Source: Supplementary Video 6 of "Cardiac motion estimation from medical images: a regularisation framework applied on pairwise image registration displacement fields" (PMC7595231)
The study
The authors develop a computational step, added after image registration, that estimates heart motion by fitting a smooth, cyclic model to frame-to-frame displacements. They test it on adult human, human fetal, chick embryo and zebrafish heart images.

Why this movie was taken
It belongs to the 4.5-day chick embryo data (inferred from file order and text; probably case chick1). High-frequency ultrasound (50 MHz) of the heart was averaged over several beats into one cycle, synchronised across planes and contrast-enhanced. Grey is processed ultrasound signal, with no fluorescent marker; red overlay is the ventricle geometry. Three panels show the same image plane: left, geometry tracked by the model ("Consistency Correction"); middle, tracking with an extra displacement field between the end-diastolic and end-systolic segmentations ("Additional Input"); right, manual segmentation. The printed counter runs 1 to 31 and is a frame number; real time is not given. Scale bar 1 mm.

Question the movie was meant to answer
How does the red ventricle region change over the cycle, and how do the two tracked versions compare with the manual one?

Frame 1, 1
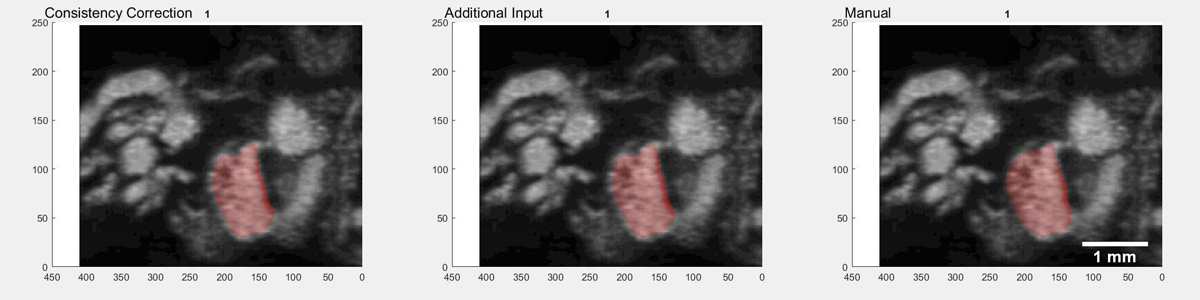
The heart of a 4.5-day chick embryo is already pumping the whole circulation, although its chambers are still being divided. In hearts of this stage, blood passes from the atrium through the atrioventricular canal into a trabeculated ventricle, then leaves by the outflow tract. Endocardial cushions, bulky gel-like swellings, serve as primitive valves. Each electrical wave triggers calcium release and sarcomere shortening in the cardiomyocytes, so the ventricle squeezes blood out and then refills as the muscle relaxes.

In published scans of this kind, blood and tissue have little natural contrast, and processing brightens spaces whose echoes fluctuate, as those of moving blood do (PMC6889516), so the bright areas are probably mostly blood. The outlined ventricle is bright within, with darker patches toward its outer side that may be trabecular muscle. The dark zone beside its straighter edge could be cushion or wall tissue, and the neighbouring bright bodies are probably other blood-filled chambers or vessels.

The ventricle measures about 0.7 mm by 1.2 mm in this plane. One frame cannot tell a filled chamber from an emptied one, so its phase is still open. The two tracked regions nearly coincide, while the manual one reaches slightly farther outward on the rounded side. The test is whether tracking captures the ventricle's emptying and refilling.

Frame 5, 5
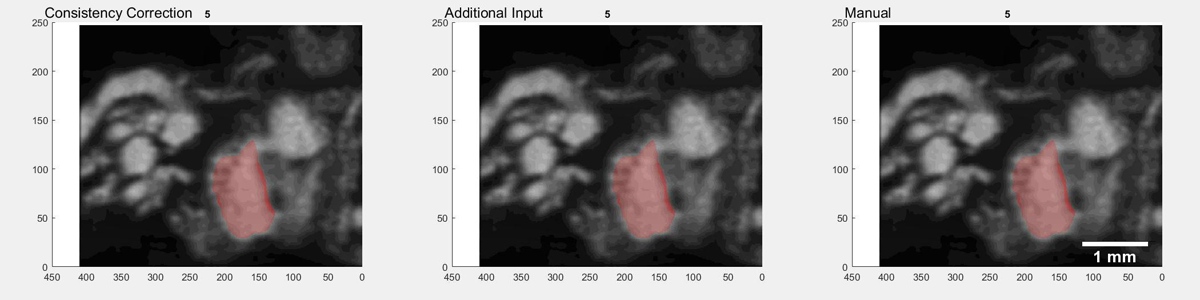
The ventricle pauses and then begins to enlarge, with no sign of ejection. Both tracked regions shrink by no more than 2% to about clock 3, then grow back to roughly 3% above their starting area, as the tip advances about 0.05 mm and the bridge to the bright body above brightens. A turn from shrinking to growing is what the end of contraction would look like, so the ventricle is probably near its emptied state. In chick hearts of about this age, the ventricle does stay contracted briefly before relaxing (PMC6889516).

The manual outline draws in by about 0.1 mm on the rounded side in a single step and then stays there. Because the tracked regions show no matching step, this is more likely a difference in where the trabeculated border was drawn than contraction. By clock 5 manual and tracked regions are almost identical.

The larger change lies across the dark zone. The curved bright band there thins and fades steadily, as a blood-filled lumen would if it were being squeezed empty or moving out of the plane, while the dark zone itself brightens a little. The bright body above bulges slightly toward it. One plane cannot establish these spaces' identity or the flow direction. The ventricle's smoother interior after the first frame is probably processing, not blood mixing.

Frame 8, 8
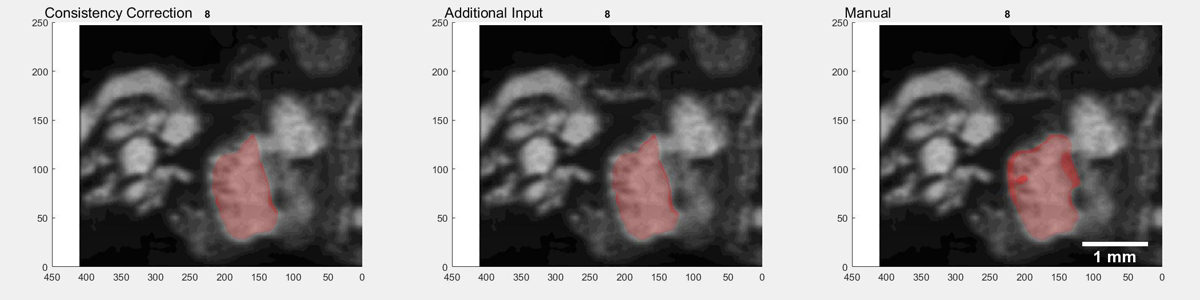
The ventricle is now filling. Both tracked regions gain about 14% in area over three steps: the pointed upper end advances about 0.06 mm toward the neighbouring bright body, and the lower and straight borders move out by a few hundredths of a millimetre, as relaxing muscle taking in blood would allow. The bridge between the two also brightens, as a blood-filled passage would if it were opening or moving into the plane. This timing favours the atrioventricular canal carrying inflow over the entrance to the outflow tract, but flow direction is not visible. The bright body does not shrink as the ventricle expands, so any blood leaving it is being replaced or comes from elsewhere.

The curved band beyond the dark zone keeps fading, leaving a blurred patch, so that space continues to empty or leave the plane even though the ventricle has begun to enlarge.

The manual region grows about 40%, mainly from frame 7, taking in the bridge and bulging nearly 0.2 mm across the upper straight side. The underlying tissue shifts far less, so much of the excess probably reflects where the trabeculae, cushion and chamber opening were assigned. The closer agreement noted at clock 5 was therefore temporary.

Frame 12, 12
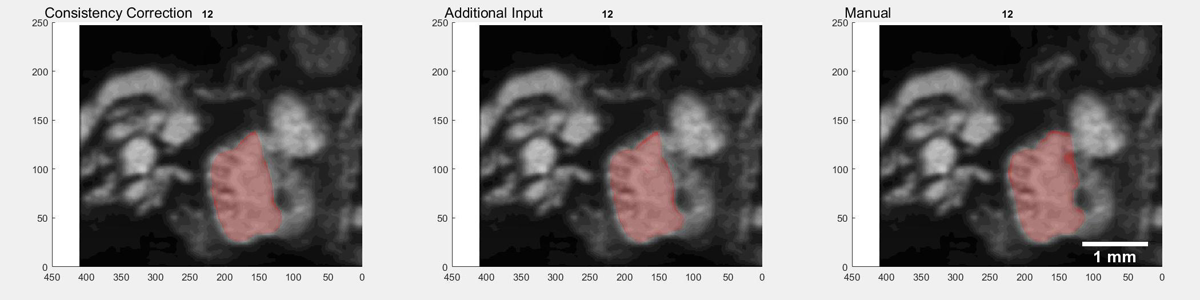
The ventricle is still relaxing and filling. Both tracked regions widen and lengthen steadily, gaining a further 17 to 19% in area, their borders moving outward by about 0.05 to 0.1 mm, most at the lower corner beside the dark zone. The dark fingers along the outer wall also become more distinct while the spaces between them brighten, as expected if blood is filling the recesses between muscle trabeculae, although better alignment with the plane could sharpen them too.

Beyond the dark zone, the blurred patch gathers into a slightly brighter crescent curving around it toward the enlarging corner. Its lower part brightens first, while its upper part stops fading only near clock 10, so that space is probably regaining blood from the ventricle's side or moving back into the plane. It could be the future right ventricle or the proximal outflow tract; the direction of flow remains unseen.

The manual region drops the bridge at frame 9 and regains it at frame 10, too abrupt for chamber motion. By clock 12 it matches the tracked regions well along the trabeculated side, but still includes more near the bridge.

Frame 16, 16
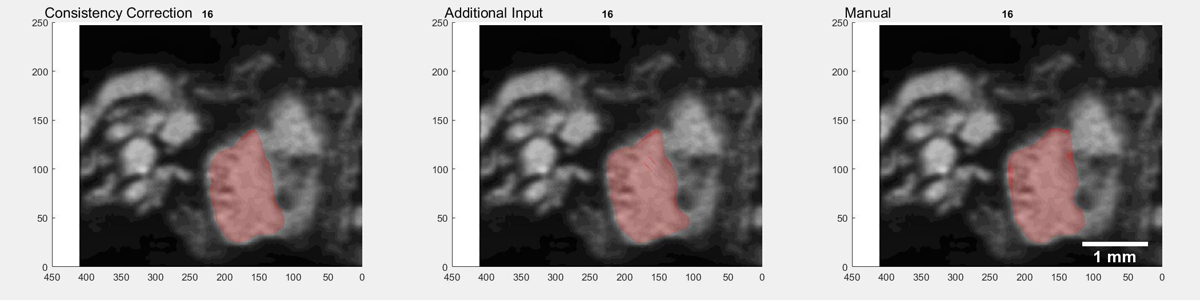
The ventricle keeps filling, more slowly than before. The two tracked regions gain about 9% and 13%, compared with 17 to 19% over the previous interval, mostly as the lower corner moves out by 0.05 to 0.08 mm, and the dark trabecular fingers keep their positions. Relaxed muscle approaching a fuller state would take in blood more slowly, but the chamber is still growing and no contraction is visible.

The neighbouring spaces change more. The crescent beyond the dark zone lengthens and broadens toward the upper body, strengthening the idea that it is a lumen regaining blood. An outflow tract would be expected to narrow while the ventricle fills, as it does at an earlier chick stage (PMC3402486), so this favours a part of the ventricle. The upper body starts to dim slightly, by about 5% in its core and mainly in the last step or two, and its lower border flattens, while its contact with the ventricle's upper end broadens. If this body is atrial, it may be starting to empty into the ventricle, but motion through the plane could also explain the dimming.

The manual lower corner pushes outward at frame 13 and retreats by frame 15, while the tracked corner advances smoothly, so this is probably segmentation variability. Manual and tracked regions still differ mainly at the bridge.

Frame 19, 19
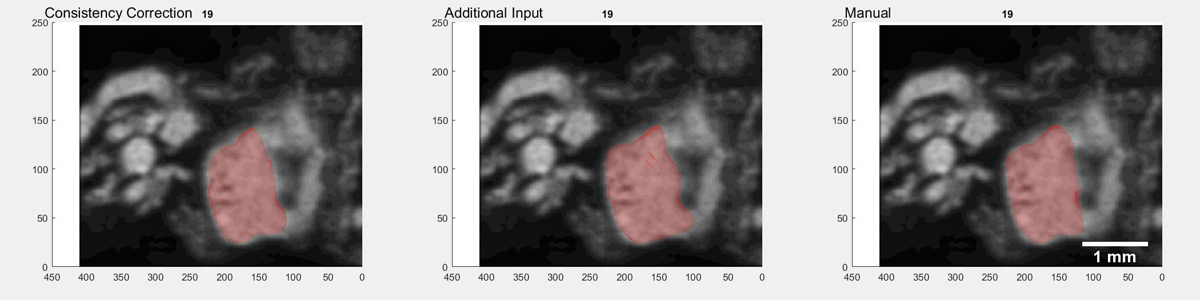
The ventricle is still filling. The tracked regions gain another 8% and 14%, somewhat more per step than over the previous interval, while the manual one gains about 5%. The upper tip, shoulder and lower corner move out by about 0.03 to 0.05 mm, and the trabecular fingers fade a little as the outer part of the chamber brightens, as recesses filling with blood would look. No wall draws inward, so systole is not yet visible.

The upper body changes most. It dims, shrinks and loses its sharp edges, with its remaining signal strongest beside the ventricle's tip and along its outer side. An atrium contracting and pushing blood into the ventricle would look like this, and the continued ventricular expansion fits; in chick hearts of about this age, atrial contraction coincides with ventricular relaxation (PMC6889516). This modestly favours the atrial reading, but the body may also be leaving the plane.

Meanwhile, the crescent sharpens into a continuous band between the ventricle's lower corner and the upper body, setting off the dark zone, probably cushion or inner wall tissue. That fits a second lumen still filling.

The manual lower corner extends at frame 17 and retracts by 18, again probably segmentation variability; near the bridge, manual and tracked borders now agree better.

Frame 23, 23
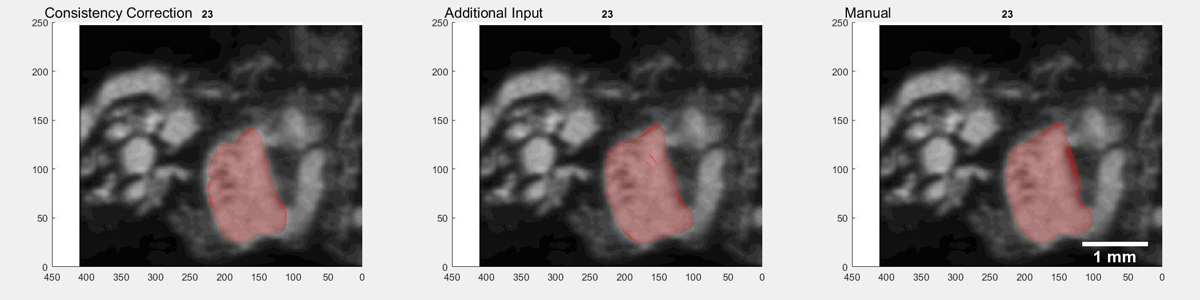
The ventricle completes its filling and turns to contraction. Both tracked regions enlarge a little further, by about 4% and 6%, peak at clock 21, and have lost 3% to 5% by clock 23, so end-diastole falls near 21 in this plane. The first inward movement is on the straight side, by about 0.04 to 0.05 mm, where darker tissue shows just inside the border. The trabecular fingers are faintest near 21 to 22 and then begin to darken, as thickening muscle squeezing its recesses would look. A shift through the plane could do the same, and the outer wall has not yet moved inward.

The upper body shrinks to its smallest and dimmest at 21 to 22, almost exactly when the ventricle is fullest, and then levels off, while its bright patch beside the ventricle's tip fades. An atrium finishing its emptying would behave this way. If the patch is the atrioventricular canal, its cushions may be closing together, though closure is not resolved. The crescent separates from the upper body and broadens into a brighter, round-ended column, still touching the ventricle's lower corner. Blood may be entering it from the ventricle, but direction remains unseen.

The manual lower corner reappears at frame 20 and stays, matching Additional Input more closely than Consistency Correction. At frame 22 its straight side jumps into dark tissue, then partly retreats, which is probably segmentation variability.

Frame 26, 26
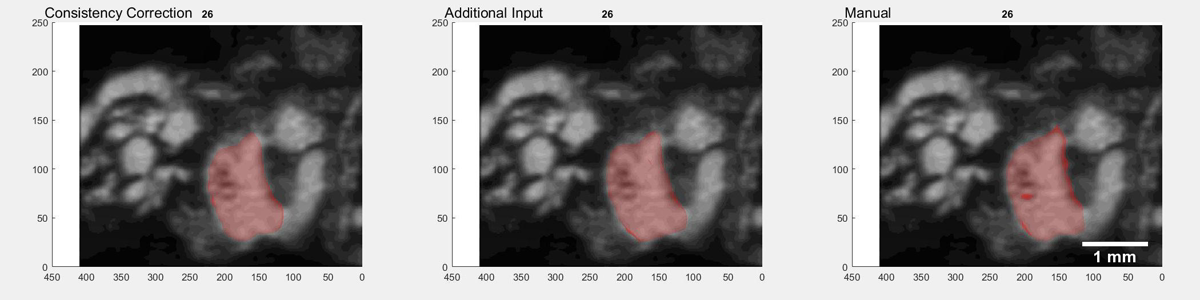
The ventricle is now contracting. Both tracked regions lose 14 to 18% of their area from clock 23, as the straight side bows inward by 0.06 to 0.1 mm and the upper tip and lower corner draw back by a similar amount. The trabecular fingers darken and thicken, as shortening muscle squeezing blood from its recesses would look. The outer wall moves less, so the visible narrowing comes mainly from the side facing the dark zone.

The upper body recovers, brightening and rounding up, while the bridge to the ventricle's tip dims further and stays narrow. An atrium refilling as the ventricle contracts behind closing cushions would do this, which strengthens the atrial reading; in hearts of about this age the atria relax quickly and the atrioventricular junction collapses during ventricular systole (PMC6889516). Ejected blood entering an outflow space, or a shift through the plane, remains possible. The column stays full and joined to the lower corner, a plausible exit route.

The manual straight side and lower corner also draw in, mostly at frame 25, supporting real contraction, although its brief tip extension then is probably segmentation variability.

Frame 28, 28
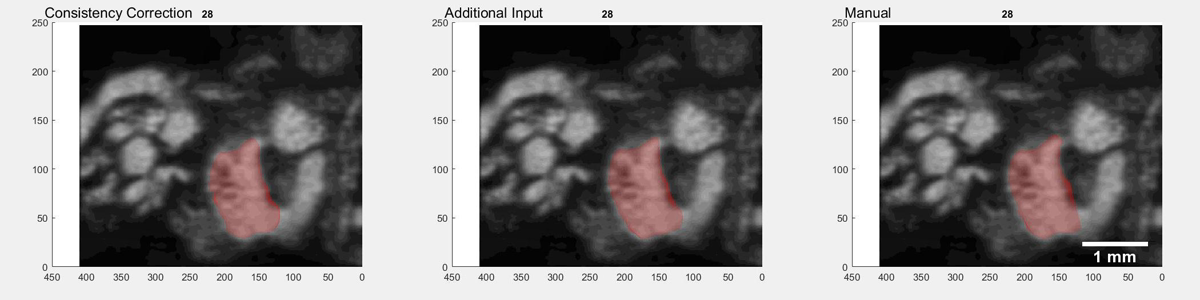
The ventricle is contracting fast: both tracked regions lose about 15% of their area in only two steps, a faster fall than over the previous interval, and the manual region loses nearly 20%. The upper tip draws back steadily by about 0.08 mm and the lower corner by 0.05 mm, and the upper shoulder sinks. The cavity therefore shortens as well as narrows, while the outer wall moves by only about 0.03 mm. The dark trabecular fingers lengthen and reach farther inward, as thickening muscle would do while emptying the recesses between them, although a shift through the plane could contribute.

The upper body enlarges and brightens further as the ventricle shrinks, while its bridge to the tip stays dim. This again fits an atrium refilling behind closed or narrowed cushions, though valve closure is not resolved. The column stays full and joined to the lower corner, so it could be receiving ejected blood, but its nearly constant size does not show flow.

The manual tip retracts, mostly at frame 27, and its shoulder drops by frame 28, independently supporting contraction. Its lower straight side still includes dark tissue, leaving the cushion or wall boundary uncertain.

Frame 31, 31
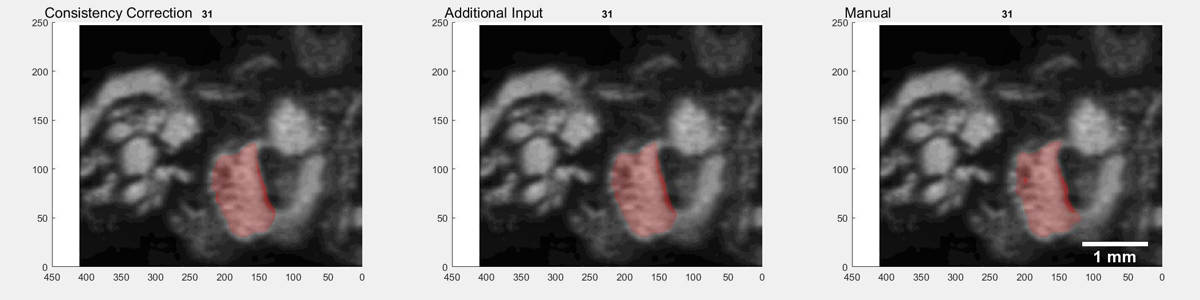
The ventricle goes on emptying but is slowing, as it would near end-systole. Both tracked regions lose a further 15 to 18% of their area, with the loss per step roughly halving by the last frame. The upper tip and lower straight side draw in by about 0.05 to 0.08 mm and the outer side by about 0.03 to 0.05 mm, while the bright trabecular side stays striped by dark fingers.

The column beside it begins to dim, by 5 to 10% and most near its join with the lower corner, without clearly narrowing. If it is the future right ventricle or proximal outflow tract, it may have begun emptying too, later than the outlined ventricle; movement out of plane remains possible. The upper body stays bright and broadens slightly while the bridge stays dim, still consistent with atrial refilling.

The ventricle and its neighbours now closely resemble clock 1, with the tracked areas within about 2% of their starting values, so these frames plausibly form one complete cycle joined near end-systole.

The manual region swells on both sides at frame 29 and recovers by frame 30, then cuts inside the trabecular edge at 31. The tracked borders change smoothly, so these jumps are probably segmentation variability.

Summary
The 4.5-day ventricle works as a trabeculated pump in a still partly divided heart: relaxed muscle lets blood in, then shortening muscle narrows the chamber and squeezes its recesses. The movie opens near end-systole. The ventricle is smallest at about clock 3, fills through clocks 5 to 20 and is fullest near 21, when the tracked section is about 70% (Consistency Correction) to 90% (Additional Input) larger than at clock 1. It then contracts, fastest around 26–28, and by 31 has lost 39 to 45% of its peak section. It resembles clock 1 by then, in tissue as well as outline, so the frames plausibly span one cycle. Fast contraction, a brief hold and slower relaxation match published chick hearts of about this age, whose ventricular ejection fraction by volume was 0.59 ± 0.10 (PMC6889516).

The upper body keeps its size to about 16, shrinks and dims to a minimum at 21–22 and recovers by 31, consistent with an atrium emptying late in filling and refilling during systole. The neighbouring column fades to about 9–10, re-forms by 19–21 and begins to dim again by 31, as a second lumen with a later cycle might. Neither identity, nor flow, is proven.

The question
The movie answers this partly. Both tracked regions expand smoothly from about clock 5 to 21, then shrink through 31. They nearly coincide when the ventricle is small but separate as it fills: at 21 Additional Input is about 14% larger (1.14 against 1.00 mm²), reaching farther at the lower corner, straight side and outer shoulder. The manual region follows the same broad cycle, peaking at 1.1–1.2 mm² at 21–22, but jumps, including more tissue at the bridge and straight side at 8, and shifting abruptly at 9–10, 22 and 29–31. In-plane overlap with manual (Dice) averages 0.935 for Consistency Correction and 0.944 for Additional Input; it is worst at 8 (0.89 for both), and Additional Input is closer in most frames and nearer to the manual size at peak filling. That advantage is small and not independent, since Additional Input uses end-diastolic and end-systolic segmentations. The near-perfect match at 5 (0.99) may mean tracking started from that outline. Smoothness and cyclic return are built into the model, so this plane alone cannot show which version is truer to the heart.

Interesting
First, the upper body stays full while the ventricle makes roughly two thirds to three quarters of its expansion, then loses about a third of its section as the ventricle tops up. Early filling might therefore come from blood passing through from the veins, or from atrial parts outside this plane, with this part of the atrium contracting late. Published simulations at this stage also infer some direct venous inflow, although there it was in late diastole (PMC6889516). I am moderately confident of the alternation, less of the cause. Doppler flow imaging with three-dimensional tracing of the chambers could test it.

Second, the column stays full while the ventricle narrows, is faintest about six frames after the ventricle is smallest, and is full again before ejection begins. An outflow tract should instead widen during ejection and close in ventricular diastole, as seen at an earlier chick stage (PMC3402486), so the right side of the ventricle, with a delay, fits somewhat better. Confidence is low, because it may leave the plane. Multi-plane imaging with optical mapping of activation would separate delayed contraction from through-plane motion.

Third, from 21 to 31 the straight side moves in by about 0.15 mm and most of the outer wall by about half that, while the trabecular zone darkens from about 90% to 73% of the inner chamber's signal. Trabeculae may help eject blood by closing their recesses, while the outer wall moves less. Confidence is low. Three-dimensional strain mapping could test this, as could comparing embryos with reduced trabeculation.

